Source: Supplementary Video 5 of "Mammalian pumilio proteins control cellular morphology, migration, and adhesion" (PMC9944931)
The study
The authors use T-REx-293 cells (a human HEK293-derived line) lacking both RNA-binding proteins PUM1 and PUM2 (double knockout, PDKO), and compare them with wild-type cells and with PDKO cells stably given back PUM1, PUM2 or a GFP control. They examine growth, cell shape, movement and contacts between cells.

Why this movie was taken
It is one of a set of five time-lapse videos of ordinary cultures (wild type, PDKO, PDKO + GFP, PDKO + PUM1, PDKO + PUM2). This one shows PDKO cells stably expressing PUM2, a puromycin-selected population. Cells were plated at 325,000 per well of a 6-well plate 24 h before imaging, with no added matrix coating described for this series. Imaging is label-free phase contrast (Biostation CT, 10× objective), so there are no fluorescent markers or colours. Single panel; one frame every 15 min over 72 h (288 frames). No clock or scale bar is visible in the frames supplied.

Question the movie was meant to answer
How do PDKO cells carrying PUM2 move, behave when they meet other cells, and occupy the growth surface over three days?

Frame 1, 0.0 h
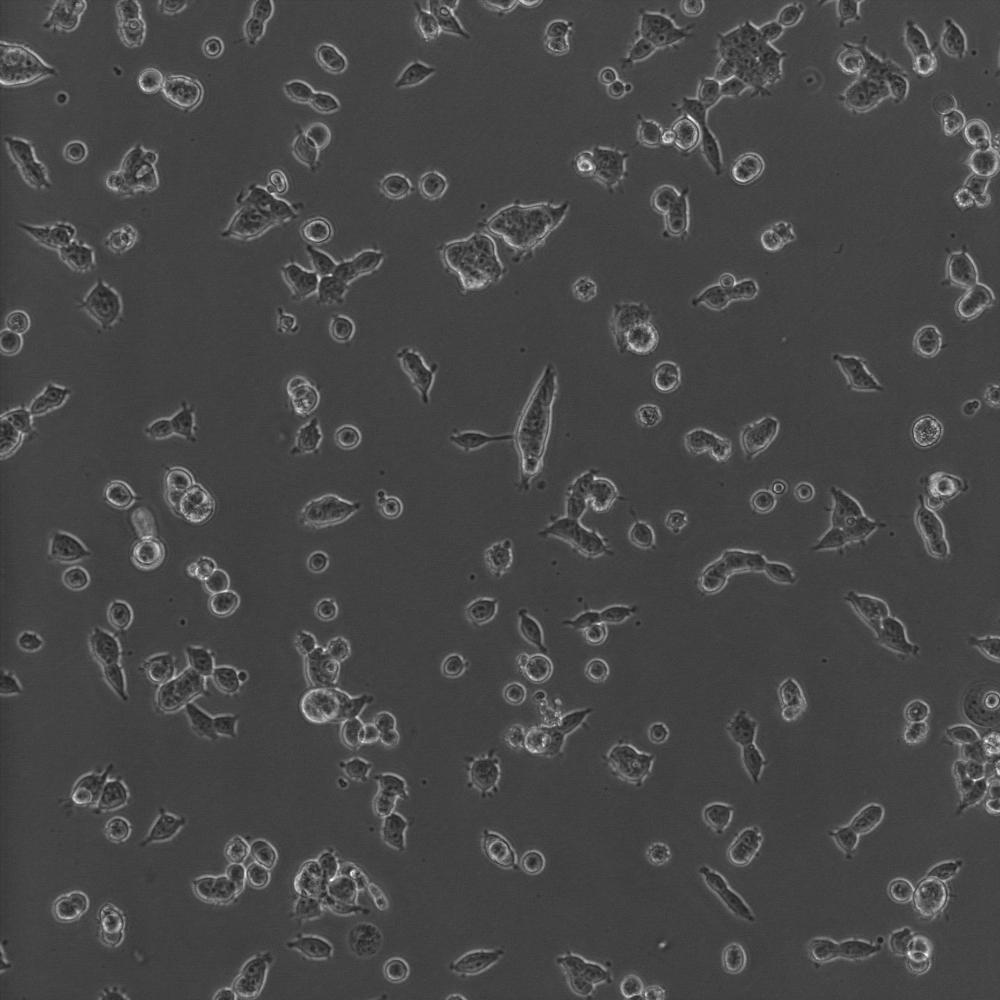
These are human HEK293-derived cells that lost both Pumilio proteins and were then stably given back PUM2. From other work, PUM2 binds UGUA-containing elements in the 3′UTRs of many mRNAs and recruits deadenylases such as CCR4-NOT, which lowers the output of those transcripts. Its effects on behaviour should therefore be indirect, through the levels of proteins for adhesion, cytoskeleton and division. HEK293 cells normally grip the dish through integrins, crawl on actin-driven protrusions, and join neighbours through cadherins into cohesive patches. The movie asks how PUM2-restored cells do this over three days; PUM2 itself is unseen, since contrast here comes only from cell thickness and refractive index.

A day after plating, the population is sparse and unevenly attached, with most of the growth surface still free. Many cells remain round and bright-rimmed, so they are thick and barely spread; some could be mitotic or dying, which one frame cannot settle. Others have flattened into spindles or polygons with short spiky protrusions, and one small cell reaches a large spindle-shaped cell through a thin process. Pairs, short chains and compact clusters show that contacts already exist, whether from division, collision or incomplete dissociation. A few unusually large, flat bodies may be polyploid cells or tightly fused-looking groups.

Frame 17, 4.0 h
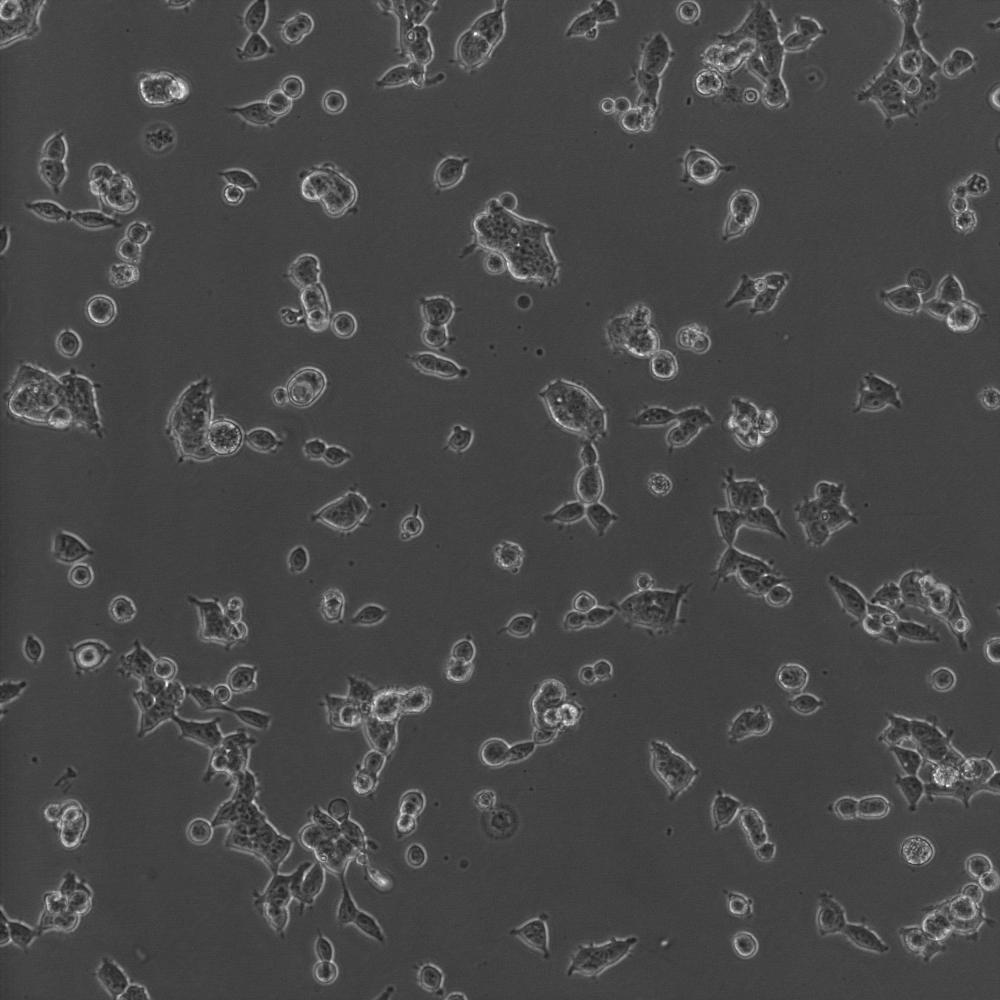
The PUM2-restored cells are assembling into cohesive strands faster than they are covering the dish. In the lower left, separate groups link into a winding one-cell-wide chain by about 2 h. By 4 h its members have flattened and packed into broader patches, so these contacts hold while cells rearrange. Cadherin junctions coupled to contractile actin would explain this, though neither is visible.

Links also remodel. The neighbouring cluster extends a chain of cells downward by 2 h, then pulls it shorter and thicker. The large spindle cell keeps its thin link to the small cell while both shift, stretching it to a long thread at 1.2 h before it parts by 1.5 h. The spindle shortens into a compact body, and later spreads again, meeting a different chain. It is therefore switching shape, probably by releasing its adhesive ends and contracting.

The two large flat bodies near each other have met and stayed together as one patch; internal borders are unclear, so fusion is not shown. Many round single cells remain, and most surface is still empty. Migration and contact explain the grouping without requiring division.

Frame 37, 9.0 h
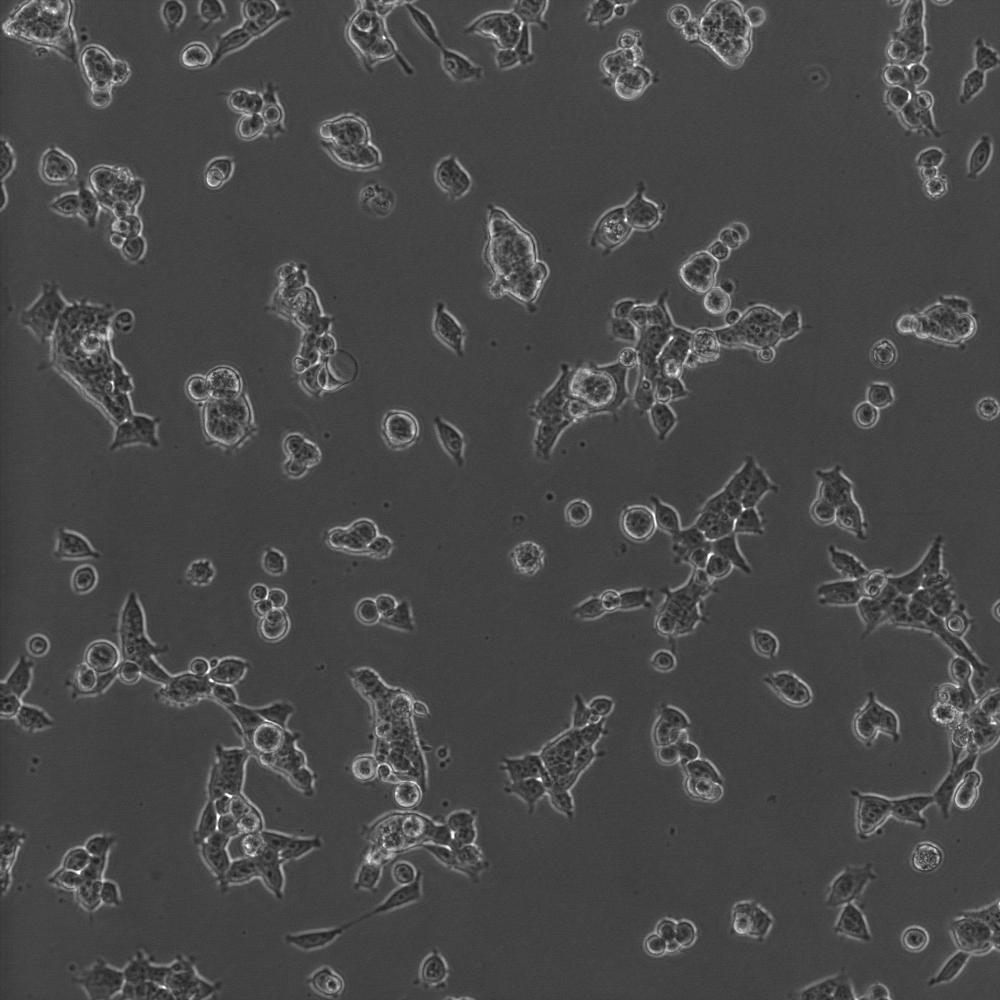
The PUM2-restored cells are coarsening into fewer, larger groups, and contacts break as well as form, which qualifies my earlier remark that contacts hold. The large former spindle cell drops the chain below it between about 4.8 and 5.8 h and joins cells on its other side. By 6.5 h it is stretched toward them. A rounded cluster reaches it by about 7.2 h, and by 9 h all are part of one branched network. Such stretching suggests pulling across adhesive contacts, probably cadherin junctions coupled to actomyosin.

The lower-left strand meets the neighbouring cluster to form a V by about 4.8 h, then largely separates from it by 6.5 h, so junctions may fail under traction. Below them, two spindle cells end up joined only by a thin tether; they may be sisters or parting neighbours.

The large flat body at upper centre stays isolated and narrows late, gaining a brighter rim as if contracting. Grouping still outpaces coverage: broad areas remain bare.

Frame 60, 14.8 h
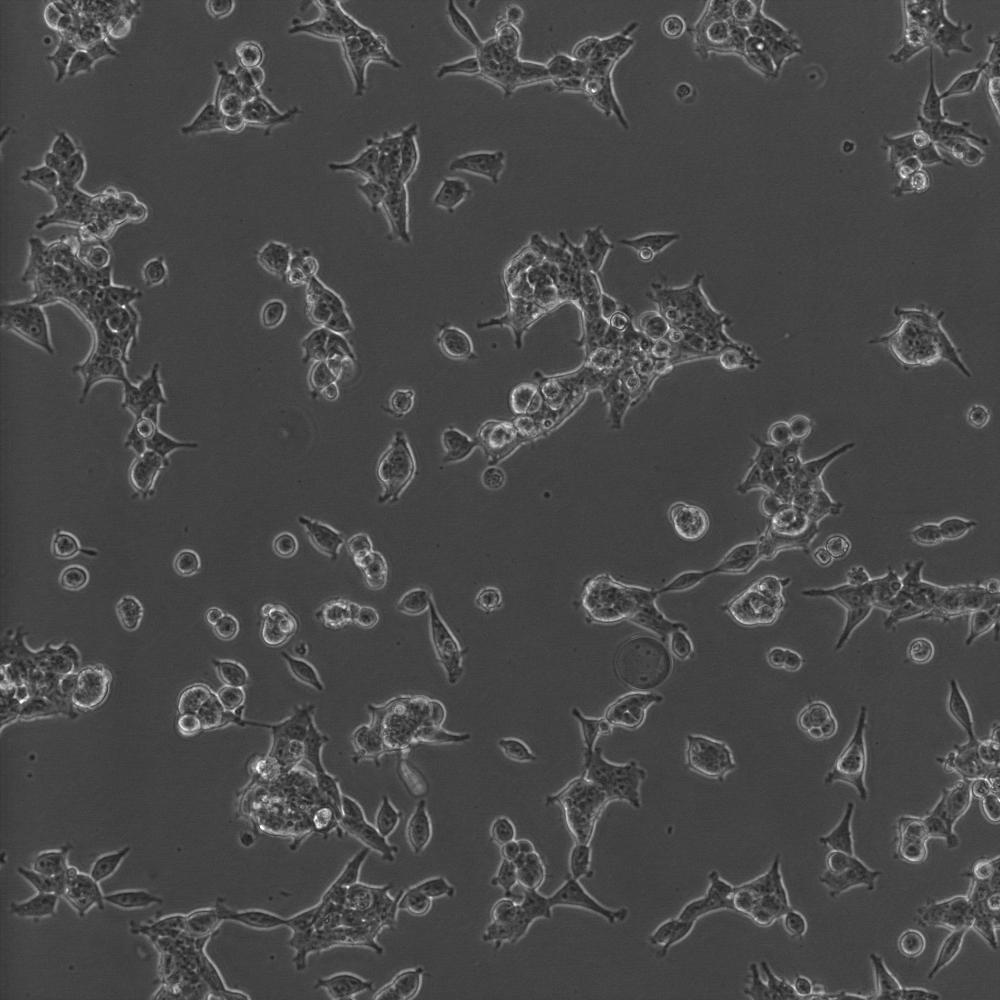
The PUM2-restored cells keep grouping by cycles of stretching, breaking and recoiling. The lower-left chain lengthens until it joins cells at the left edge, around 10–11 h, then thins to a thread and parts in the middle by about 12.8 h. One half draws back into the edge cluster; the other compacts into a small cluster that stays on a thin tether to the flat patch beside it. A bridge below the center likewise forms by 11.5 h but loses its right-hand end by about 13.2 h. Actomyosin tension probably exceeds the strength of the narrowest junctions, while broader contacts survive.

The once-isolated large body at upper center contracts, is met by the branched network around 12 h, and by 14.8 h has spread into it, so it remains motile and adhesive.

Loosely held clumps add a second route to grouping. Pale, thin-walled balloons appear on or near some clusters, perhaps fluid-filled blebs from swollen or dying cells. A rounded cluster carrying such a balloon and a granular body leaves its place after 12.8 h. One frame later a clump with the same parts sits on the flat patch, where it attaches and builds a thick mound by 14.8 h. It probably floated there, so weak anchorage need not end a group's adhesion. Bare surface still dominates.

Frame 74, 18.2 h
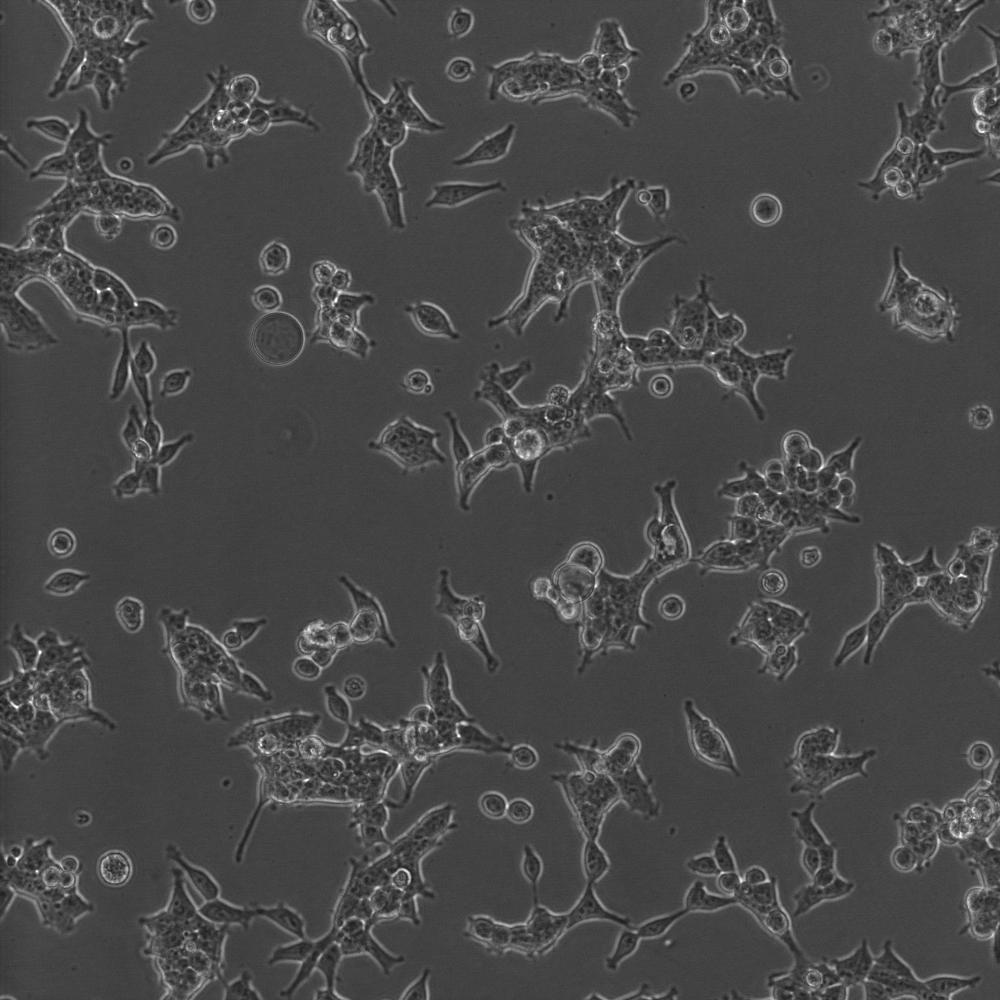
The PUM2-restored groups now flatten as well as gather, so cell-dish adhesion is probably gaining on the cell-cell and cortical tension that rounds aggregates up. The thick lobe of the central network spreads between about 15 and 17.8 h into a spiky-edged sheet, while its link to the rest thins to a narrow neck. The thick mound below and left of it merges with the neighboring rounded cluster by about 17 h, and both flatten into one patch. The small cluster once tethered to the mound separates, then spreads on its own.

A rounded body right of center reaches a bridge by 16.5 h and elongates into a spindle joined to the adjacent patch. It was therefore viable and able to attach.

A pale balloon swells on the small chain left of the central network by 17 h, and a similar sphere lies free beside it at 18.2 h. A shed bleb or swollen dying cell would fit. Grouping leaves wide bare areas, and division is not needed to explain these changes.

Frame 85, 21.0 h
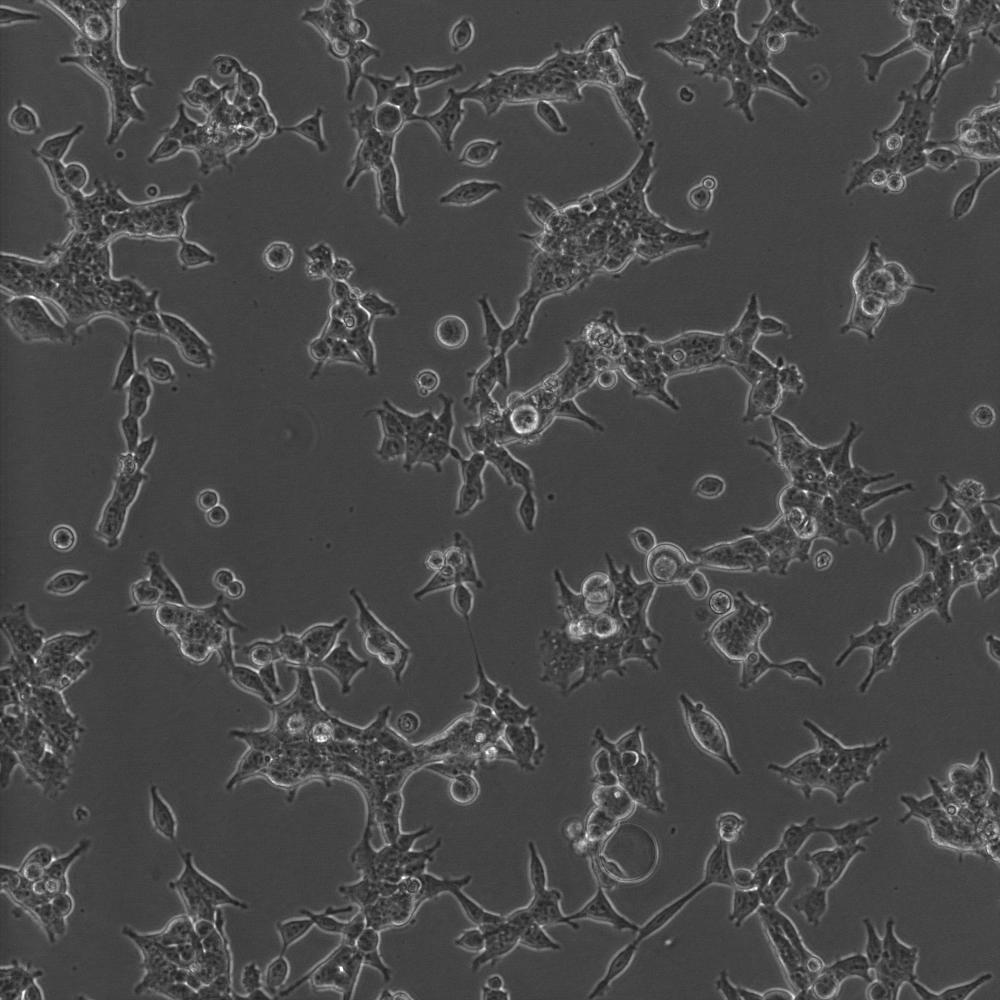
The PUM2-restored population still grows its groups mainly by movement and contact; an apparent division left of center is better read as a travelling pair. A spindle cell with a small round cell attached to it leaves a cluster edge by about 18.5 h. The two overlap so closely around 19.8–20.5 h that they resemble one rounded cell, then lie side by side as an equal doublet by 21 h. Both bodies were distinguishable before the overlap, so mitosis is not needed. A second doublet appears nearby suddenly, so it probably drifted in.

The lower-left patch becomes a hub: it fuses broadly with the patch below, retracts its long trailing process by 19.5 h, and meets the cluster above it around 20 h. It also reaches a small spindle group by 19.5 h, but that bridge thins to a thread by 21 h, again suggesting that traction strains narrow contacts.

The central sheet thins its old neck to a thread and connects through a different arm, so the network swaps junctions. The grape-like aggregate to its right flattens into a spiky sheet, extending the spreading trend, and the network's arm reaches it. Large bare areas remain.

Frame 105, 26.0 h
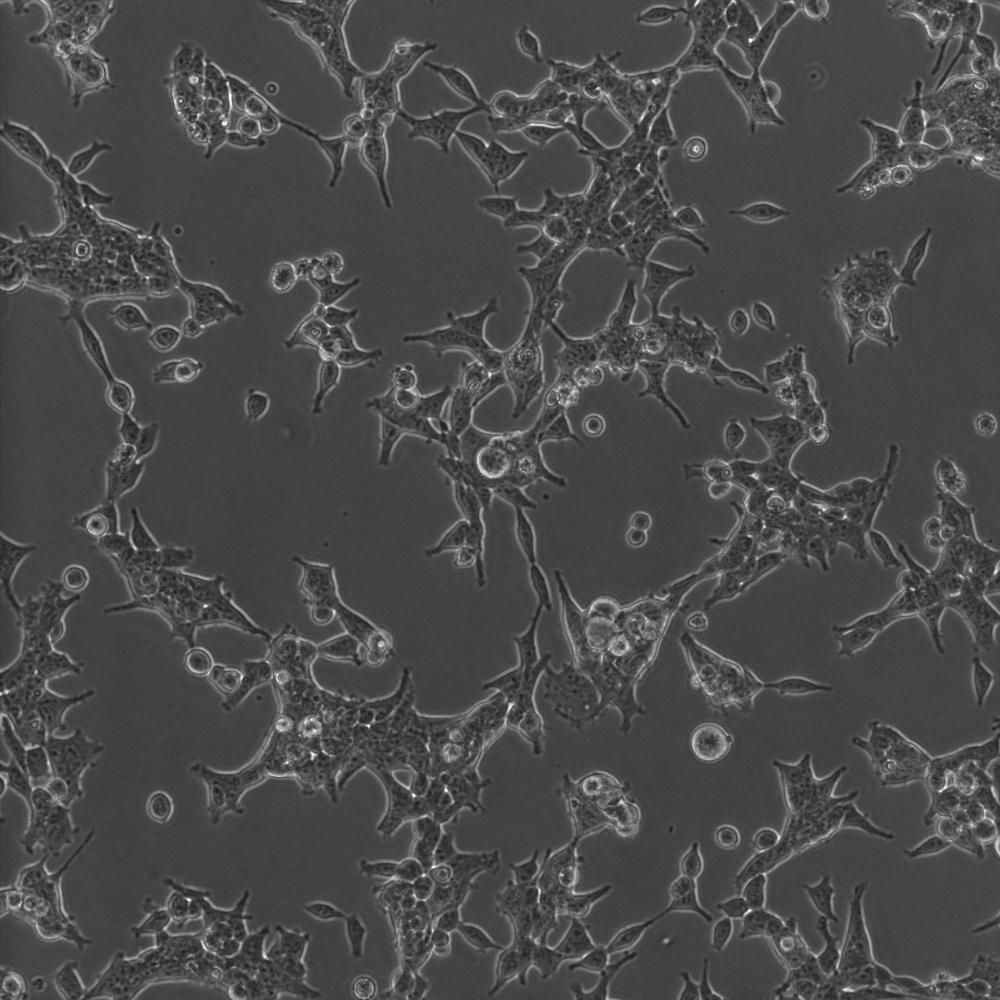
The PUM2-restored groups are now connecting into a field-wide mesh, with bridges forming faster than they are lost. The thread from the small spindle group to the lower hub stretches further and is gone by 22.8 h, while the group joins the central network's arm. A neighbouring arm then lengthens as a single-file chain and meets a process from the hub by 26 h. On the left, the hanging chain joins the cluster below by about 22.8 h. The upper sheet links to its neighbours and touches the central network again by about 25 h, enclosing a bare gap. Straight, concave edges suggest actomyosin tension carried across cell-cell junctions and anchored at dish adhesions.

Proliferation now has its first clear example. A small isolated cell right of centre stays round through 25.5 h and is an equal doublet at 25.8 h, with nothing else nearby to drift in, as mitotic rounding and cytokinesis would produce. A large isolated spindle cell rounds up by about 24.8 h and stays round and smooth, probably arrested in mitosis, though weakened adhesion is possible. Coverage still lags behind connection.

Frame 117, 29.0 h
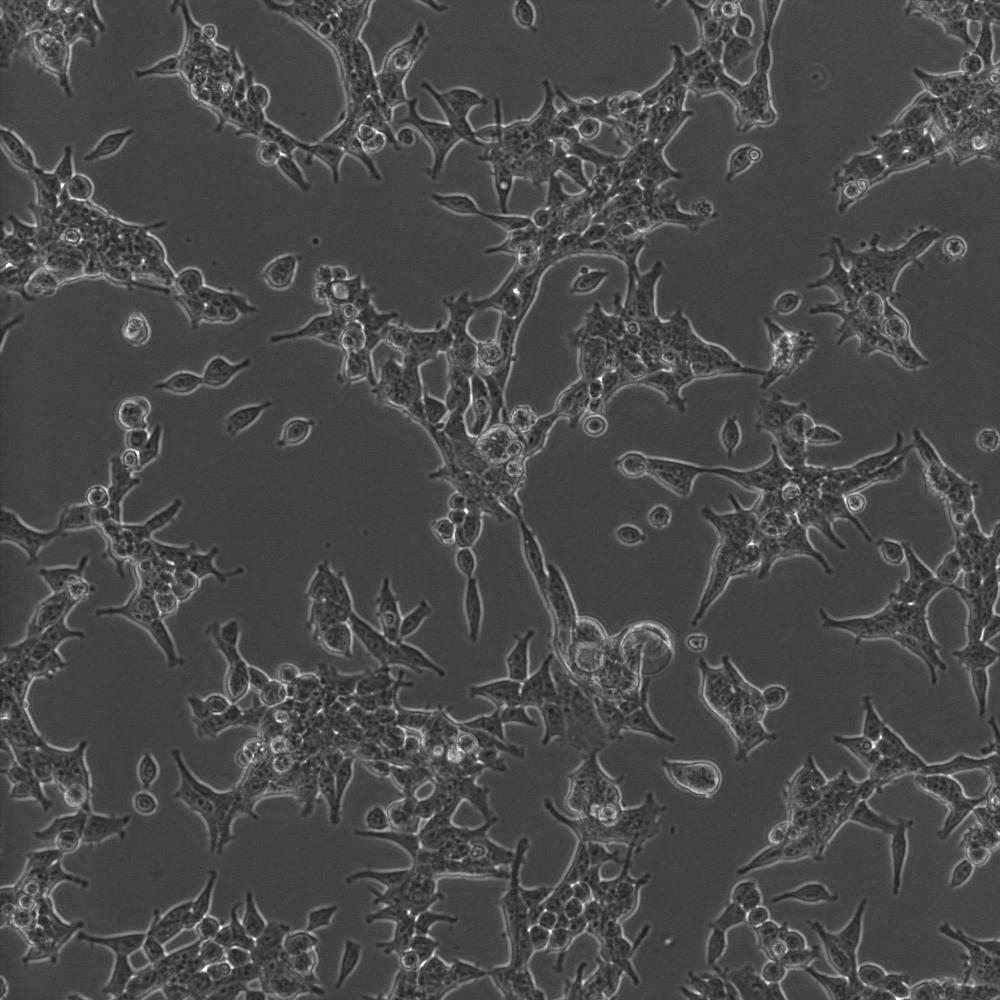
The PUM2-restored mesh is exchanging links rather than steadily closing, so my claim that bridges form faster than they are lost does not extend beyond 26 h. The central chain leaves the hub's process by about 26.5 h and attaches to the balloon-bearing patch, becoming a taut strand. That patch loses its opposite arm around 28–28.5 h, then compacts toward the strand as its balloons enlarge. Released tension would explain the compaction; the balloons suggest swelling or damaged cells. The left hanging chain also breaks above and recoils, then separates from the hub, while a small cluster joins the central network by about 28 h.

Daughters of the earlier doublet spread and separate by 27.5 h, so division can also supply single motile cells. The large rounded cell looks two-lobed at 27 h, but is one round body by 28 h and a spreading teardrop by 29 h. Failed cytokinesis is possible, as is transient blebbing; nuclei are not resolved. Wide bare areas persist.

